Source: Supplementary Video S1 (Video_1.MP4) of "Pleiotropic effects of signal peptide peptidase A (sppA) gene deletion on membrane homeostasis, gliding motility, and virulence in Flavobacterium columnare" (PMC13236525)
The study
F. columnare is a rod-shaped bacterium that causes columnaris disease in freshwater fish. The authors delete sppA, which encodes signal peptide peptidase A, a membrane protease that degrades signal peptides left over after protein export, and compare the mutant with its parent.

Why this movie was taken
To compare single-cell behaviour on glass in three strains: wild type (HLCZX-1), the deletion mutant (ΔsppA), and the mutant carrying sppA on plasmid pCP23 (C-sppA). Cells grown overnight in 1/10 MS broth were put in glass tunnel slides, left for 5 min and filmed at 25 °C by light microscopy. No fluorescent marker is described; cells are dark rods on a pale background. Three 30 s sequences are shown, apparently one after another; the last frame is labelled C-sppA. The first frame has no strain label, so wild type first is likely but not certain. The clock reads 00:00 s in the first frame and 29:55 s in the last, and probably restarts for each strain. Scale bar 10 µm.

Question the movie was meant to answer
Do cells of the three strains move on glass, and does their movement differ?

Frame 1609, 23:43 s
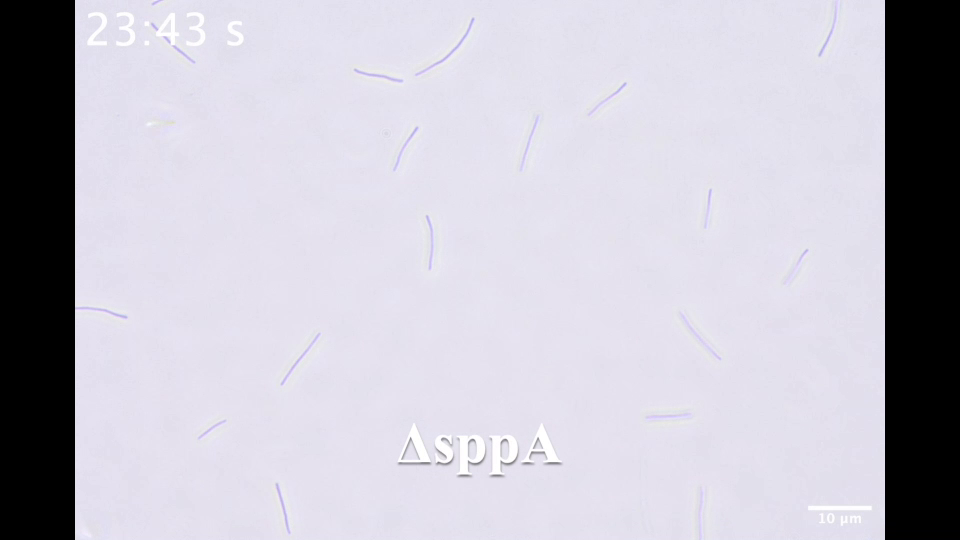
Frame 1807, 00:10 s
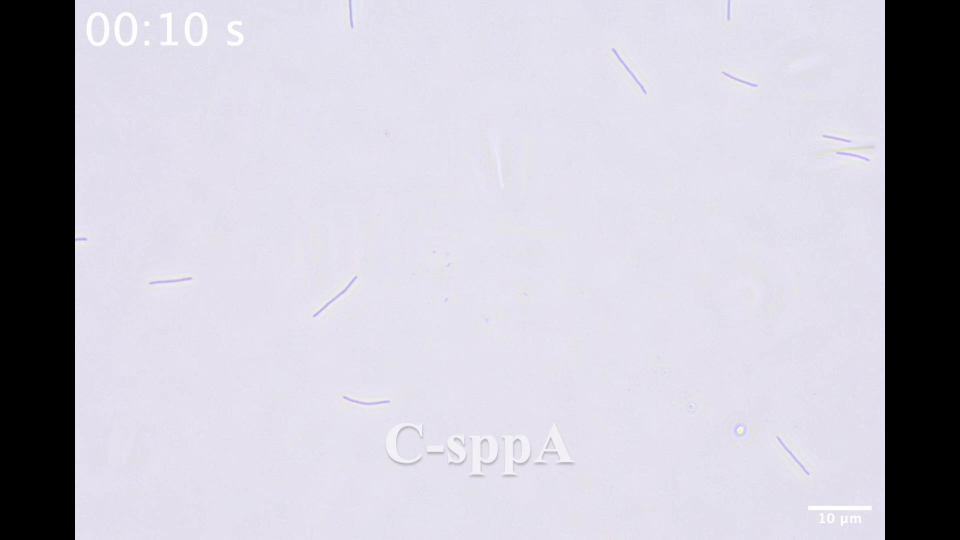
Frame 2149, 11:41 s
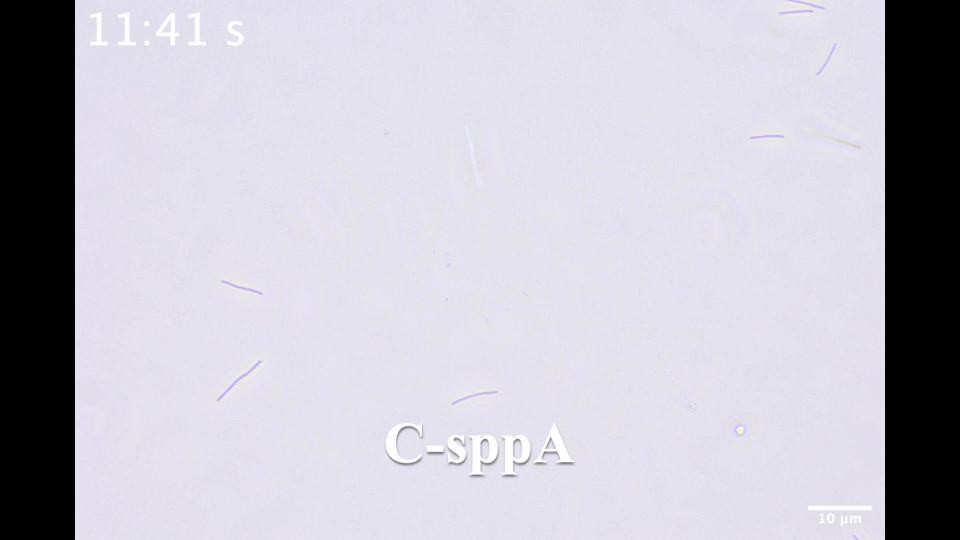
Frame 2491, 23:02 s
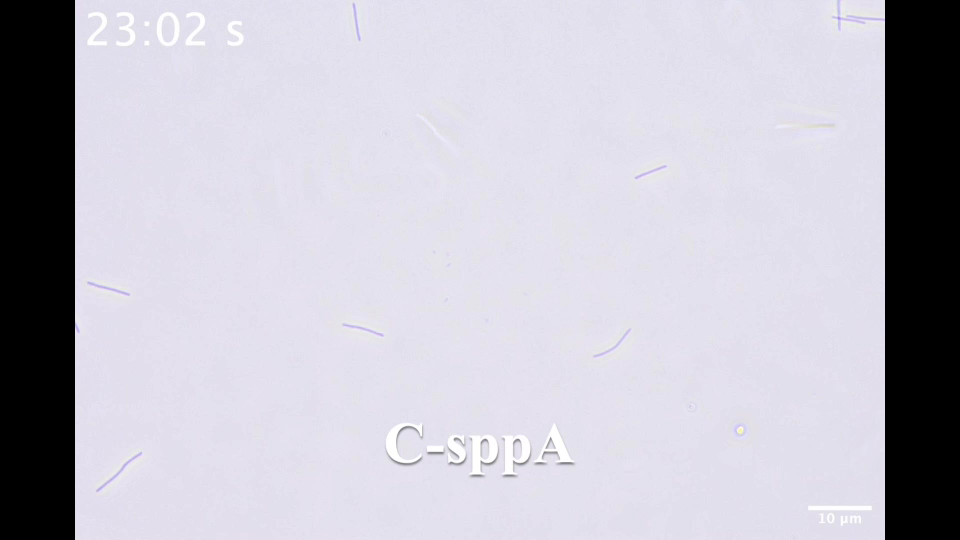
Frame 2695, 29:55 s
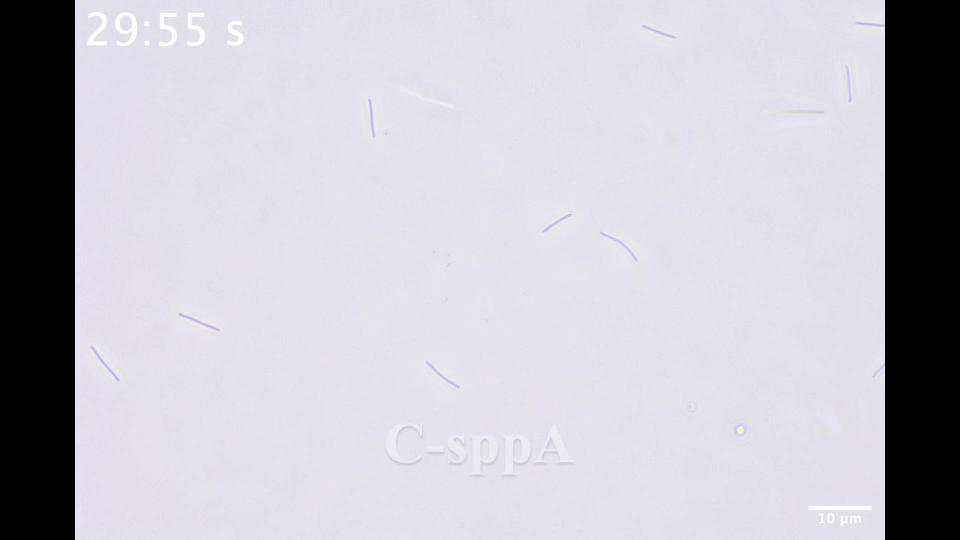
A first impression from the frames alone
Steering may be set by body roll: the bend flips while the rod goes straight, then locks with its concave side inward while the path curves. Frames: in the C-sppA rod the concave side changes several times between about 9 and 22 s, while the path bends only gently. After that the bend keeps one side and the path turns about 100° toward it. A curved WT rod (about frames 308-895) also arcs toward its concave side. Established: F. johnsoniae rolls as it glides. Inference: rolling averages out the curvature and gives straight runs; when rolling stops, the fixed bend works like a rudder. That would be a steering mechanism separate from reversal or polar pivoting. Flexing of the body by the adhesins could also give these shapes.

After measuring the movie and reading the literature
Bent gliding bacteria: bend flips straight, fixed curves
Gently bent fish-pathogen bacteria gliding on glass ran nearly straight while their bend kept changing sides and curved toward the inside of the bend in the four cells that held it on one side, but whether the body really rolls, and whether that steers it, is untested.

The steering idea is not proven: roll is never seen directly, cause and effect cannot be separated here, and in most cells a simpler account is enough. The observation itself holds.

In the named restored cell the bend changed side repeatedly between 8.5 and 21.2 s while it covered 27.3 um and turned a net 7 degrees. The bend then stayed on one side and the cell turned 106 degrees toward the concave side over 19.1 um, the last flip coming before the turn. None of 18 immobile mutant cells shows such flipping. Across ten moving cells re-measured with robust headings, 4 of 4 long one-sided stretches, one per cell and two strains, turned concave-ward by a median of 40 degrees, against 7 degrees in 18 flipping stretches. At shorter length it was 7 of 8, and a difference remained when bend strength was matched, though with only two locked cells.

That pattern alone does not show steering by roll. A flexible rod that trails its leading pole is concave toward every turn by geometry. Such rods, simulated, also give the neat shape orbits that first looked like roll. Five of eight cells change bend mainly front first, as trailing predicts, and one is mixed. Two of eight change rear first, in 4 of 4 and 3 of 3 flips. Simulated trail followers never average that order; a rolling twisted rod can. Simple in-plane flexing lacks the rotation sense of these two cells, but a travelling bend wave was not simulated. Roll is known in F. johnsoniae, once per 6.1 um; the apparent values here are longer, 8.5 to 26 um.

So the complete sequence, with trailing excluded, rests on one cell. Even that cell twice held a strong bend for over two seconds with 1 to 3 degrees of turn. The named wild-type cell kept its bend and turned about 106 degrees, but less than its bend predicts at first, and more sharply after a pause beside another cell. One-sided adhesion could both stop the roll and turn the cell.

The source paper plots the hooked path in Figure 4 without comment. Nearest opened work shows roll in Flavobacterium without this link to turning, rotation-linked steering in cyanobacterial filaments and roll averaging in sperm. What would be new is the timing of bend flips against path curvature in a single gliding rod. A bead or dye spot on bent cells would decide it; roll continuing through tight arcs would refute it.

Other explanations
(a) Flexible rod trailing its leading pole. For: front-first flips in 5 of 8 cells, lags near the value for a follower in C8, WT3 and WT4, and shape orbits like synthetic followers. Against: rear-first flips in 2 of 8 cells. Likely a main cause of the body-path correlation in many cells, about 45%; about 15% for C9.
(b) Active flexing of the body by adhesins. For: flips irregular in time. Against: simple in-plane flexing has no rotation sense. A travelling bend wave was not simulated and could mimic rear-first flips. About 20%.
(c) One-sided adhesion or drag stops roll and turns the cell, so roll is a by-product. Fits the same data, and WT6 pauses before its sharper turn next to another cell. Not excluded; about 30%, overlapping the main account.
(d) Bend strength, not bend stability, sets turning. Locked windows are more bent (0.061 vs 0.032/um); matching leaves a difference but only 2 locked cells. Partly open.
(e) Noise, drift, splicing. Excluded by deltasppA cells and the frame check; under 2%.

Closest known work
Nearest opened: PMC9870892: F. johnsoniae cells roll counterclockwise seen from the rear, 6.1 um per revolution, by surface label. Same: roll during gliding in the genus. Different: the passages read do not link roll to bent bodies or turning.
PMC12956854 (opened): cyanobacterial filaments steer by bending linked to rotation and friction; near in idea, but multicellular, always right-handed, with rotation causing the bend.
PMC4354980 (opened): rolling sperm average out an asymmetric beat and non-rolling sperm circle; same principle in swimming.
PMC12239597 (opened): F. johnsoniae long runs and sudden turns from motors turning the opposite way.
PMC5879114 (opened): F. columnare glides straight and turns by attaching one end and rotating.
PMC13056149 (opened): gliding diatoms change path curvature by switching contact line.
PMC4286792 (opened): corkscrew shape sets the helical path of ookinetes.
PMC13104615 (review, opened): how the cell decides its way is open.
PMC8986121 (opened): screw-like motion as a model.
PMC5018149: could not be opened.
Left as new: the timing of bend flips against path curvature in a single gliding Bacteroidetes cell.

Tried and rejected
Two-component shape orbits as proof of roll: rejected, since synthetic trail followers give them too. Front-rear lag over whole tracks aliased in periodic cells; flip-by-flip order used. Distance from the head's trail did not separate models. Centroid headings in a check included unwrapping errors for WT6 (and its P values 0.058 and 0.0005 used them); replaced by chord headings, which also reduced the large turns listed for flipping WT7 in a check to below 20 deg. Darkness along the body gave no usable sign of out-of-plane roll. C6 is unreliable near the image edge after 24.5 s; WT8 was entering the field with unreliable bend before about 19 s.

